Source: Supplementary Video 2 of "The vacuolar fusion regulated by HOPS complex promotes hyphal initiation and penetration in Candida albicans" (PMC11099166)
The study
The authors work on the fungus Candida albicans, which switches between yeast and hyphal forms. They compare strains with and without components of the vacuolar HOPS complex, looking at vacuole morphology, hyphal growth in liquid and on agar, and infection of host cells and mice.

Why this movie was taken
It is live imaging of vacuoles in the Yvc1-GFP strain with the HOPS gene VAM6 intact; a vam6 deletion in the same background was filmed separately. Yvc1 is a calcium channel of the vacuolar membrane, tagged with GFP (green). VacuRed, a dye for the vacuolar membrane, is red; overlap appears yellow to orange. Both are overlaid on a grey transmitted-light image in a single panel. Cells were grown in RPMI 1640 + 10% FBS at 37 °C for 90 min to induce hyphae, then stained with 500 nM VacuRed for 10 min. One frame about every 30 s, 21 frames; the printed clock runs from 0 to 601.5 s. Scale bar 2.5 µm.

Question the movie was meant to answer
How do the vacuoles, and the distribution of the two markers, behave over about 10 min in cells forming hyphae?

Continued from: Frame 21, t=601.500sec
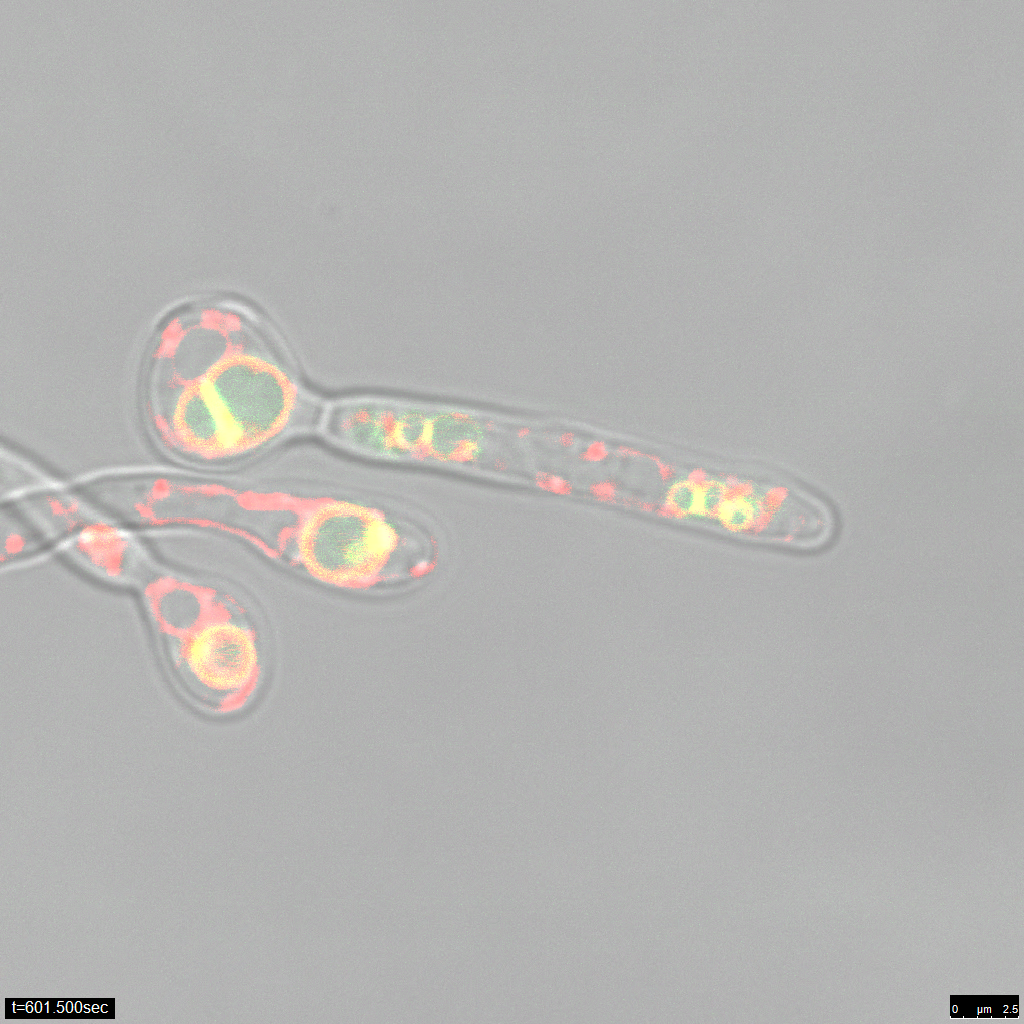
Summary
These hypha-forming *C. albicans* cells keep large vacuoles in lasting but flexible contact. Yvc1 and VacuRed share the vacuolar membranes at 0 s. The mother's docked pair keeps its 2.3 µm partition through 601 s, so contact alone does not bring rapid merger. In other yeasts, HOPS tethers vacuoles before SNARE-driven fusion, but neither is seen directly here. The lower cell's partition is broken at 90 s, whole again at 150 s, oblique from 180 to 360 s, and from 390 s a steady 1 µm patch near the side facing the cell's free end. A docked pair that rolls or tilts fits this; the vacuole also drifts sideways by about 1.3 µm. Behind the clear hypha's apex, elongated vacuoles round up mostly within 30 s, and the cluster shortens from 4.9 to 3.9 µm. Near the neck, an elongated vacuole rounds up by 330 s with a 0.8 µm vacuole at its edge. VacuRed reaches spots and threads by 90 s, and by 360 s it outlines rings and cortex, probably nuclear envelope and ER. The hyphal tip advances about 0.2 µm in 240 s and little, if at all, afterwards.

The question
The movie answers partly. With VAM6 intact, large vacuoles stay docked while smaller ones reshape. I saw no proven fusion or fission. The best candidates are a merger behind the apex between 211 and 241 s and a fission near the neck between 300 and 330 s, and rotation or focus could explain both. The mother's pair shows the stability at 0, 180, 360 and 601 s; the lower cell shows the shifting contact at 60, 90, 150, 360 and 390 s. The markers begin together, then diverge: dye without Yvc1 grows from about 2 to 27 µm² while the area of Yvc1 hardly changes. In the separately filmed vam6 deletion, cells hold scattered small vacuoles and no large partitioned ones, which supports a role for HOPS in building large vacuoles. A single focal plane cannot exclude fusion elsewhere, and each strain is represented by one field here.

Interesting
1. VacuRed outlines Yvc1-poor rings about 2 µm wide beside vacuoles in the mother and the rounded cell; partial arcs behind the apical cluster may mark another in the hypha. They are probably nuclei, with the mother and hypha each holding one after mitosis. Confidence is moderate for the complete rings, low for the arcs. In the filmed vam6 deletion field the dye did not spread this way, so spreading may depend on the vacuoles' state or on differences in staining between samples. Nuclear-envelope and ER markers plus a DNA stain, and repeated fields of both strains, would test this.

2. Yvc1 is enriched where vacuoles touch. Near the neck, where the signal is not saturated, the contact is about four times as bright as the outer membrane, more than two stacked membranes would give. In budding yeast some vacuolar transporters are likewise concentrated in the contact zone, which is cast into the lumen and degraded when vacuoles fuse (PMC6299085). Confidence is moderate, because membrane tilt affects the comparison and VacuRed is saturated. Unsaturated z-stacks with a second vacuolar membrane protein, plus FRAP, would help.

3. The tip nearly stalls, where about 0.4 µm per minute is reported at 37.5 °C (PMC7643834). Tips in the vam6 deletion movie barely move either, so shared imaging or staining conditions are likelier than the vacuole changes to be the cause. The stall is fairly clear, its cause uncertain. Unstained, low-light and dye-dose controls would separate these effects.

